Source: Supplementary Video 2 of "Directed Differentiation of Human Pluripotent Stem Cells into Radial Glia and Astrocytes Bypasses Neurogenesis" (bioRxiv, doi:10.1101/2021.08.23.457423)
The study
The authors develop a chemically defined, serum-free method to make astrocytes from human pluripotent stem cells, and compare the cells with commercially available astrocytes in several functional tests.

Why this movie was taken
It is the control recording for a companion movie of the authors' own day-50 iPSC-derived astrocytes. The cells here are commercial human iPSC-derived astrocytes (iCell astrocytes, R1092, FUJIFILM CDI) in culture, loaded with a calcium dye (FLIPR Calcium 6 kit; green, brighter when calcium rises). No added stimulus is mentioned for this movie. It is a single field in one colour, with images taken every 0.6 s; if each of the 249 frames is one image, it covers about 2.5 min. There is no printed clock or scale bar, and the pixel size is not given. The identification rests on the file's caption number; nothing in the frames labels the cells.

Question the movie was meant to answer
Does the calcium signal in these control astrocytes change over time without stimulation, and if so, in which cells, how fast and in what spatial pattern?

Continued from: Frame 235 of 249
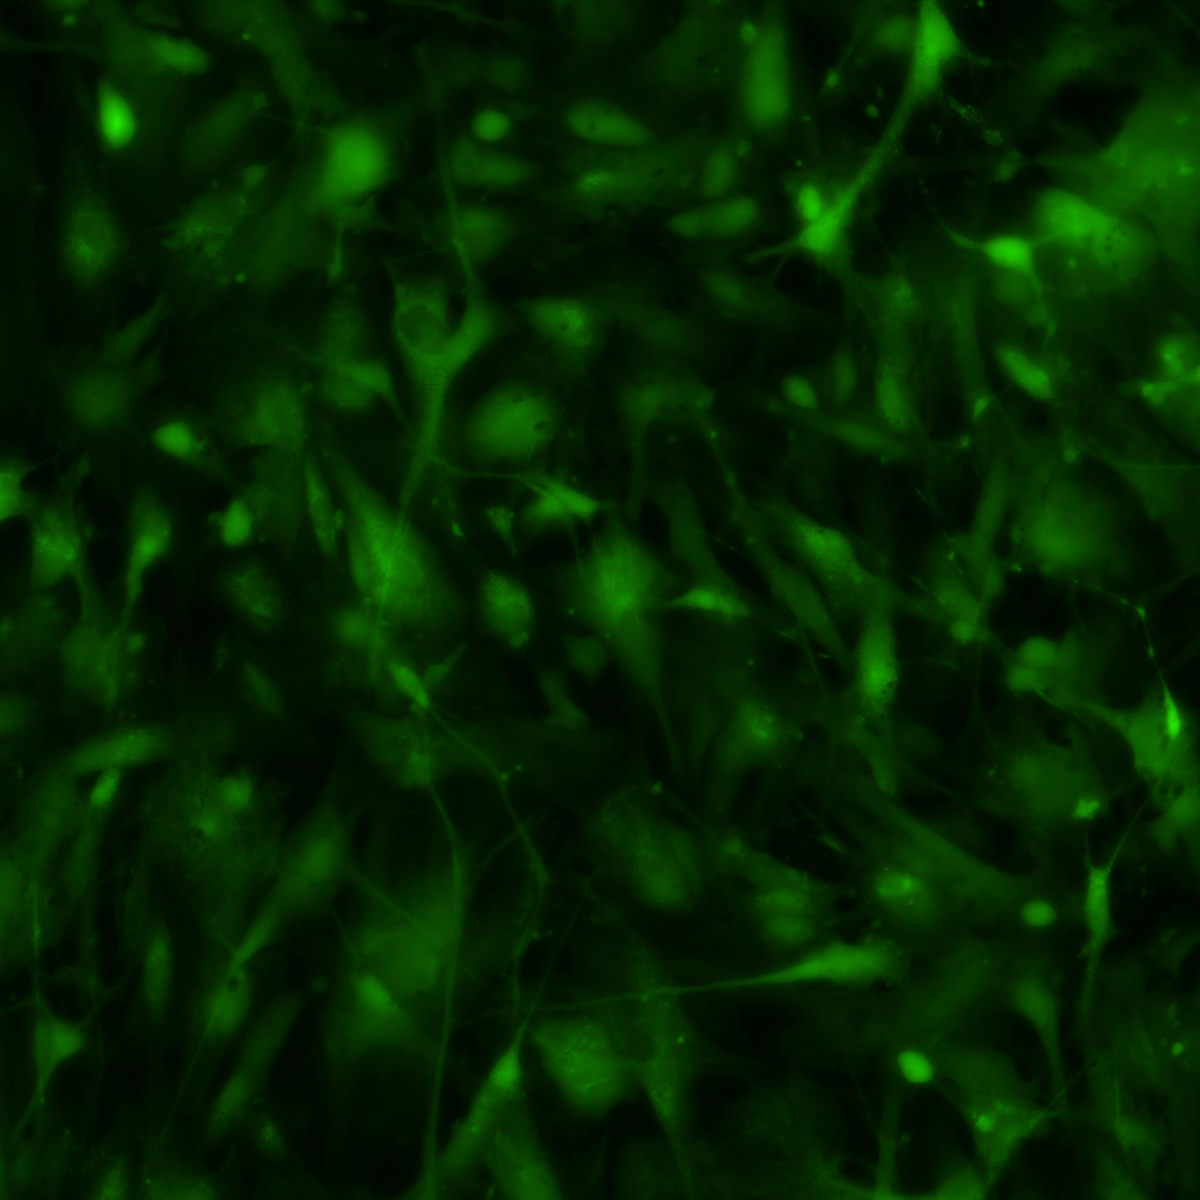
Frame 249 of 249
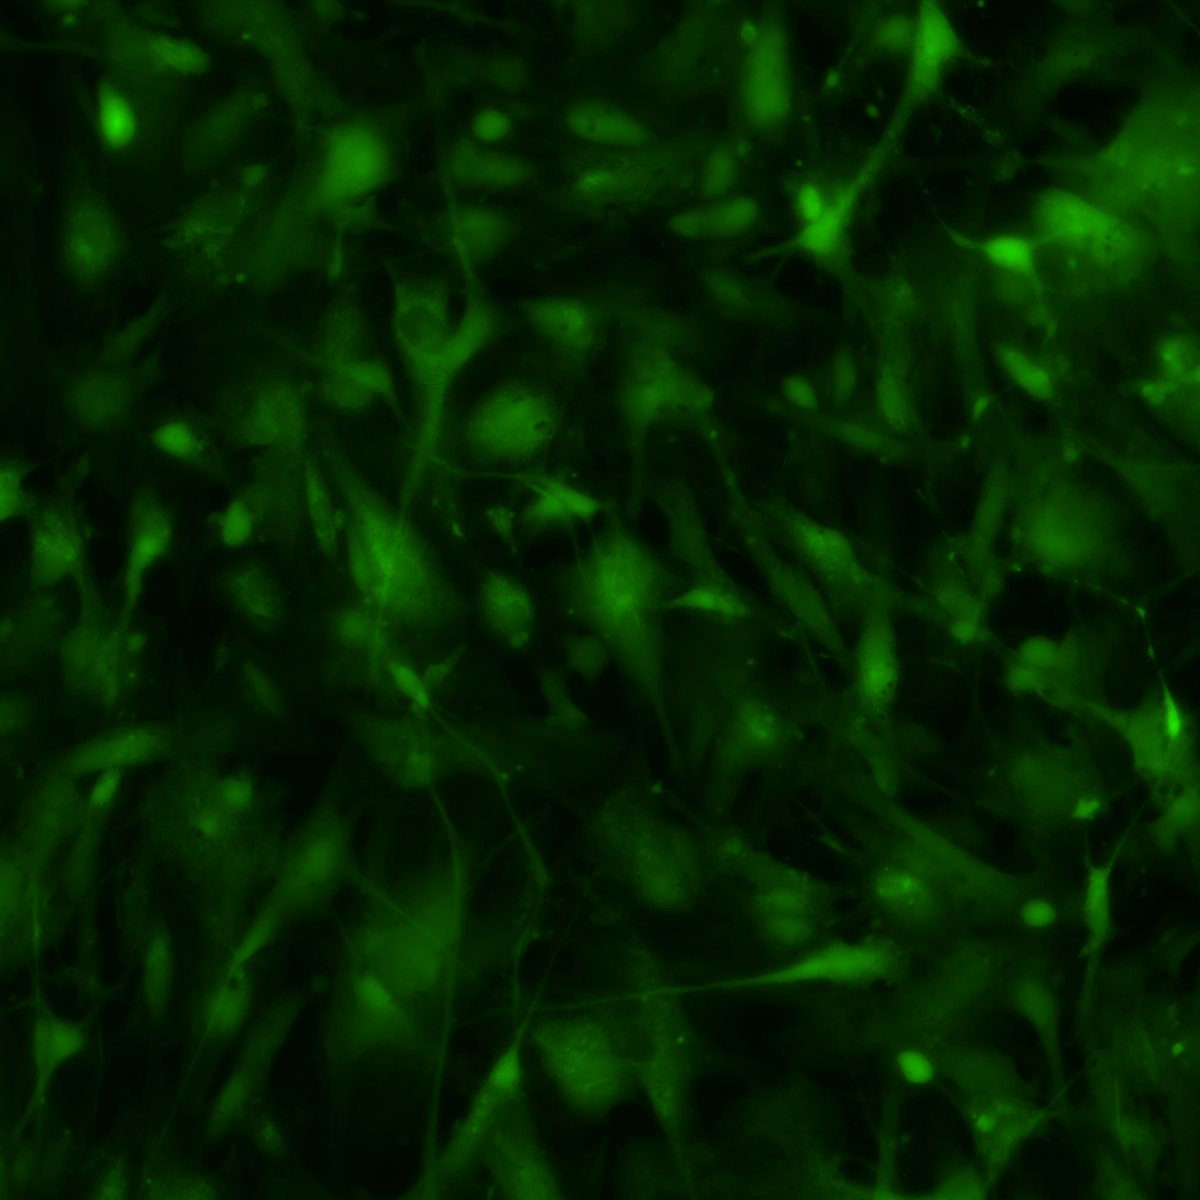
A fresh calcium rise breaks the lull just before the recording ends. Over about 8 s, one arched astrocyte beyond the rounded neighbour of the Y-shaped cell first creeps upward, then fills in through its broad body almost entirely in the last 2 s. Release or entry now outpaces removal there, and this slow-then-steep course suggests regenerative release. The rounded neighbour stays level and the Y-shaped cell fades slightly, which argues against a focus or lamp change and gives no sign of a shared signal. The rise is still under way, so its peak is unknown.

The long process beside the flat cell fades further, completing most of its transient, while the spindle-shaped cell falls more slowly.

These control astrocytes therefore show calcium activity without added stimulus in about half of the cell bodies that can be distinguished: whole-cell rises over seconds to tens of seconds, recoveries often over tens of seconds, a few apparently process-confined signals, and no sharp travelling wave. IP3-driven ER release is the likeliest source, but without blockers or calcium-free medium this movie cannot separate it from entry.

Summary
Astrocytes hold resting cytosolic calcium low with ER and plasma-membrane pumps; IP3-receptor release or calcium entry raises it until removal catches up. For the first 19 s these cells showed no full transient, though one rounded cell was starting to rise. By 32 s scattered cells were rising, and at about 32–37 s the large branched cell climbed steeply through its soma and processes. It was recovering by 45 s, when the compact spiky cell was near its peak and the broad cell with two oval centres stayed high. The small triangular cell below the curved cell was near the top of the display range at about 65–80 s. A spread cell rose at about 60–75 s, and the spindle cell touching it followed about 14 s later, peaking near 96 s. A large round soma rose over the same period, and the tall branched cell near the upper edge climbed slowly to about 113 s. Most cells then recovered until an arched cell rose in the last 2 s. A uniform 7% brightening at 92 s is an imaging or display step. IP3-driven release is the likely source, but it was not tested.

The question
Yes, the signal changes with no stimulus mentioned. Of about 140 distinguishable cell bodies, roughly half brighten by more than half over their early level, although overlap and stray light make this count approximate. Steep phases take about 2–4 s, most full climbs about 8–30 s, and the fall to half about 10–40 s. Cells peak at different times, many with quiet neighbours, and no sharp wave front is visible. The activity is not spread evenly in time, however: cells on one side of the field tend to rise about 30 s before those on the other. Frames 54–62 show the onset, 76 the branched and spiky cells, 115–127 the triangular and spread cells, 142–209 the spindle cell, and 249 the late rise. The movie answers clearly that activity occurs and is asynchronous. It answers only partly for rates and fine pattern: clipping hides peaks, dye intensity is uncalibrated, and overlap obscures thin processes. One field also cannot establish how these cells compare with the authors' own.

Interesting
First, the Y-shaped cell and a rounded cell lose their nuclear outlines as they brighten and regain them later. Between 19 and 76 s the signal over the Y-shaped cell's nucleus rose by about 45%, against about 25% in nearby cytoplasm. Calcium may enter and leave the nucleus with the cytosol, as it does in hippocampal neurons (PMC1950097). I am moderately confident, because cytoplasm above and below the nucleus contributes; a nuclear-targeted sensor with confocal imaging would test it.

Second, some cells climb slowly and then steeply, while the spindle cell's unclipped process and the tall branched cell rise without an obvious jump, the latter over about 30 s. This could reflect different release thresholds or different reliance on entry. My confidence is moderate for the time courses and low for the cause; IP3-receptor block, ER depletion and calcium-free medium could separate them.

Third, the drift in timing across the field, and the spread cell rising before the spindle cell it touches, hint that cells are not fully independent. A slow diffusing signal, uneven cell state or uneven illumination could produce this, and stray light makes neighbours look more alike. My confidence is low; gap-junction or purinergic blockers, lower light and repeated fields would test it.

